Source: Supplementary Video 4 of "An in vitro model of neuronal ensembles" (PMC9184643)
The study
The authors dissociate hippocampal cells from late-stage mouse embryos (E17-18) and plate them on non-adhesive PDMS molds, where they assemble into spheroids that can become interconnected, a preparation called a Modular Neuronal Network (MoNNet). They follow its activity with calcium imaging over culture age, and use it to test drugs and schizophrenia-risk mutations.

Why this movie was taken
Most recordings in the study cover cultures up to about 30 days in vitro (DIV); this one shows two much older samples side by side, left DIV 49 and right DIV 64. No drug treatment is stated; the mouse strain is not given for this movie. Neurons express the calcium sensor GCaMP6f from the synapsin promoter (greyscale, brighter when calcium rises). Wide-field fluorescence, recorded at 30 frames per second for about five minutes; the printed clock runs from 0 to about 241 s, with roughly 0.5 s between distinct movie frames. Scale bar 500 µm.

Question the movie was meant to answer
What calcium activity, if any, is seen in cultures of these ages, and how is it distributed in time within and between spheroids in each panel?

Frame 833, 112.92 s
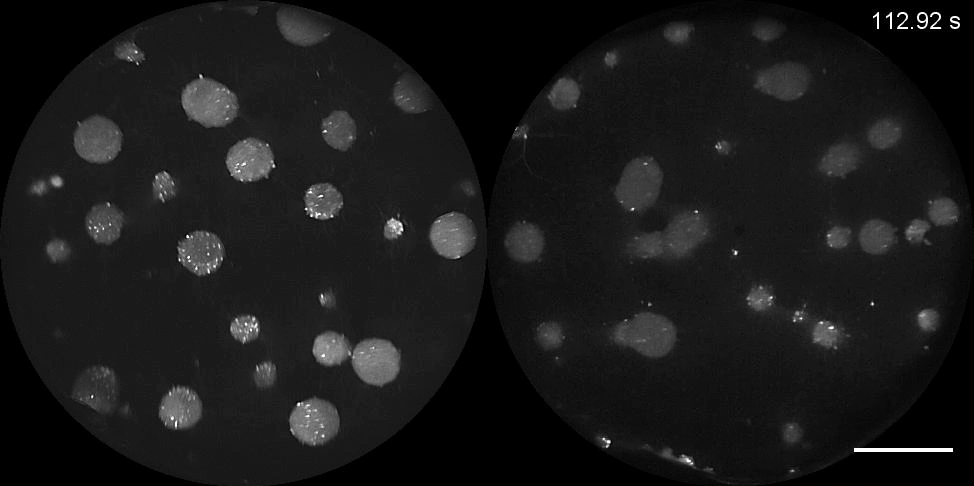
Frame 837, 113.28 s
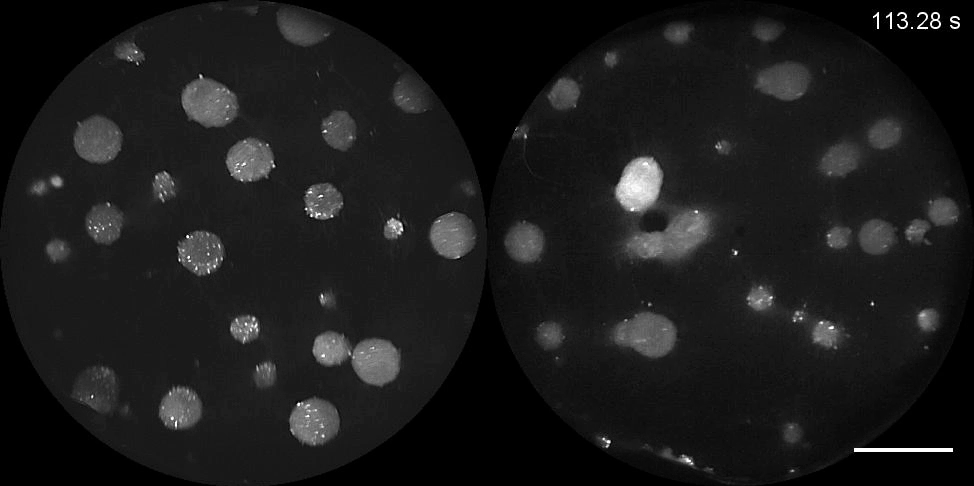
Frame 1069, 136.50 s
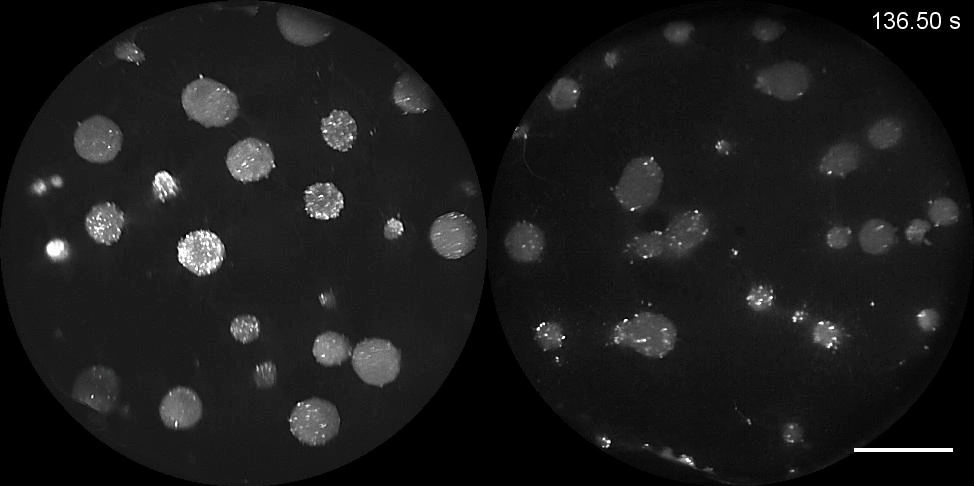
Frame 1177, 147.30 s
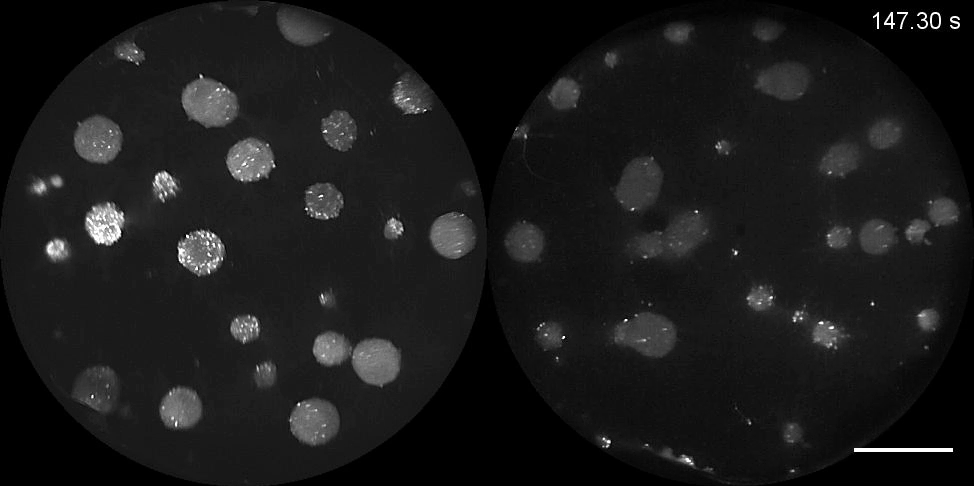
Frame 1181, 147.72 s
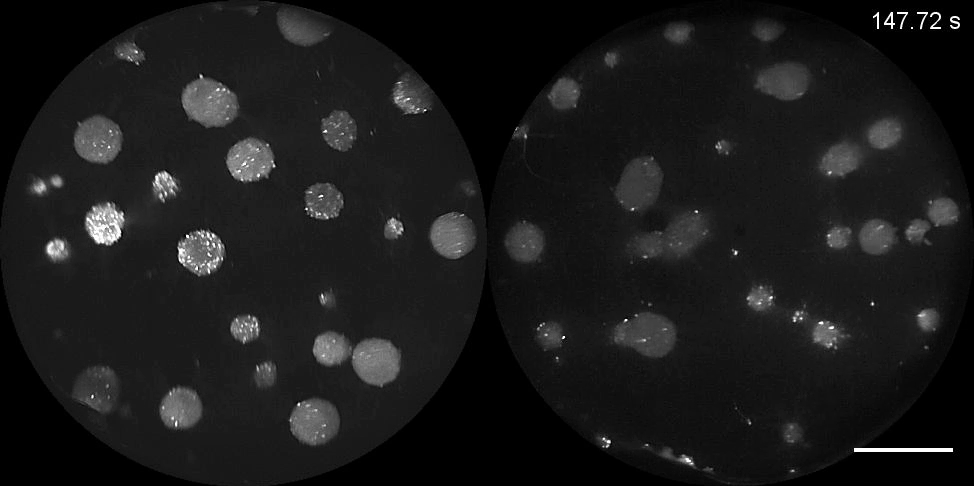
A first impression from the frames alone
A burst turns into a train of in-phase pulses about every 1.2-1.6 s, lasting roughly 15-20 s and recruiting a third spheroid. Elsewhere in this panel events are single bursts or doublets. From 113 s the oval spheroid bursts, the bilobed one ignites by 117.7 s, and they pulse in step until about 132 s while the pear-shaped one joins by about 123.7 s. This resembles superbursts or a seizure-like clonic phase, but with a slow internal rhythm and phase locking between separate bodies. The interval resembles that between the two pulses of the pear-shaped spheroid's own earlier doublets (about 1.6-3 s), so the train could be a doublet mechanism that fails to stop. The pulses are seen; the seizure-like interpretation is inference.

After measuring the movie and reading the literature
Neighbouring neuron clusters pulse together during one long burst
In one 64-day-old network of mouse neuron clusters, on one occasion, a large burst turned into a 15-20 s train of pulses about 1.4 s apart that neighbouring clusters joined, most pulses falling in the same video sample (0.4 s); this looks like the "superbursts" long known from dense neuron cultures.

What cannot be tested comes first. The frames here are 0.4 s apart, there is one such event in one DIV 64 sample, and no blocker was applied. Order of firing, faster inner structure and cause are open.

What is seen: the oval spheroid bursts at 113.3 s. From 117.7 s it and both lobes of the bilobed body peak in the same sample for 11 of 11 pulses up to 131.7 s, 1.2-1.6 s apart. The pear-shaped body, about 770 um away, jumps in at 123.3-123.7 s. Counting all 11 pulses, the left round spheroid matches 10 exactly, the pear 9, two others 9, another 7, and all are within one sample. Body signals are well above local rings, so this is not stray light. Signal falls between pulses about as fast as after isolated bursts, which makes a hidden faster rhythm unlikely but not excluded.

What changes in the first reading: seven bodies take part, not three. The train does not slow as a clonic phase would; the period goes from 1.50 to about 1.37 s. The doublet idea is weak, since the train starts outside the pear and two of three doublet second pulses are panel-wide; the third is not.

What speaks against a seizure with an after-effect: the pear has four burst episodes before and none after, but two other participants burst twice more, and the oval and bilobed bodies were silent beforehand too. Only four later events were available to compare small responses.

Recurrence: 4 of 5 other movies contain a train at the loose setting, 2 of 5 at the strictest, with one spheroid each in Video 2 and Video 5 before drug. Bicuculline gives 0 of 16. Isolated spheroids give 0 of 46, but the detector missed one ripple there, so single spheroids may ring on their own.

The paper uses Video 4 only to show long-term activity; Figs 1, 2, 5 and 7 plot other samples or summaries, and its supplementary traces could not be viewed. Mature hippocampal cultures are known to make 10-30 s superbursts, and linked clusters pass on strong bursts selectively. I read the event as a superburst shared by coupled spheroids. What is left as new is narrow: separate bodies joining seconds apart and then sharing a slow visible rhythm, once. The pear's four small responses before it joined do not grow steadily, so build-up over pulses is not shown.

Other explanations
1. Seizure-like clonic phase: about 0.1. For: long train, recruitment; the pear has 7 large peaks (4 episodes) before 112 s and 0 after 137 s. Against: period shortens, 1.50 to 1.37 s; two participants, 760/297 and 826/335, each burst again twice after 137 s; oval and bilobed had no large event before either, so their later silence says nothing. Small responses to panel-wide events fall (oval median 11.0 to 2.4), but only 4 later events and different starting sides. No electrophysiology.
2. Doublet mechanism in the pear that fails to stop: about 0.1. Against: train starts in the oval 10 s earlier; 2 of 3 doublet second pulses are panel-wide. For: 1 of 3 is not, and its interval is 1.2 s.
3. Common driver of all bodies instead of mutual coupling: not separable at 0.4 s; compatible with the superburst reading.
4. Aliasing of a faster rhythm: about 0.05. Against: falls between pulses match isolated-burst decay; 1.4 s pulses also appear at 0.28 s sampling. Not excluded without full-rate frames.
5. Scattered light, lamp flicker, focus: under 0.03. Against: ring controls; several right-hand spheroids lack a matching pulse for up to 6 of 11.

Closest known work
Nearest: PMC5802926 (opened, passages): hippocampal cultures at 30-40 DIV make spontaneous long superbursts of 10-30 s, in 8 of 11 cultures. Same: tissue, maturity, duration, first burst then many small ones. Differs: flat culture on electrodes, about 11 Hz inner rhythm, no separate bodies. Left as new here: a 1.4 s visible rhythm shared by separate spheroids that join seconds apart, 1 event.
PMC3770920 (opened, passages): hyaluronidase-treated hippocampal cultures make 11-100 s seizure-like superbursts and calcium superoscillations. Differs: treated, flat.
PMC4841573 (opened, passages): connected clusters pass stronger bursts more often, delays to about 250 ms. Differs: single bursts, no recruitment after seconds of pulsing.
PMC10534818 (opened, passages): 3D clusters with network calcium bursts (interval 3.07 s at DIV 22) and a fluctuating plateau ascribed to re-excitation.
PMC10511538 (opened, passages): four linked clusters, network bursts of about 0.4-0.5 s in changing order.
PMC4446271 (listing only): 2-5 s reverberation explained by synaptic depression and facilitation.

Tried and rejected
Corrected from my first version: the per-pulse fractions of a check are rises from the preceding trough, not falls; the falls were then measured. The claim that the involved group gives no large event afterwards was dropped, since 760/297 and 826/335 do. The claim of steadily growing pear responses was dropped.
Also rejected: intermediate frames in the viewer repeat kept ones; first digit clustering merged digits, redone; detector hits in Video 2 Phase III repeating every 7 s were clock pixels and were excluded. Threshold scan: DIV 64 panel 8/24 loose, 2/24 strictest; DIV 49 panel 0/22 in all, but its decays are slow and could hide pulses; no rate per age is claimed. Isolated spheroids 0/46 is not used as proof that links are needed, because the detector missed one rippled burst. Pear is up to 27% saturated in the train, so its pulse depth is underestimated.

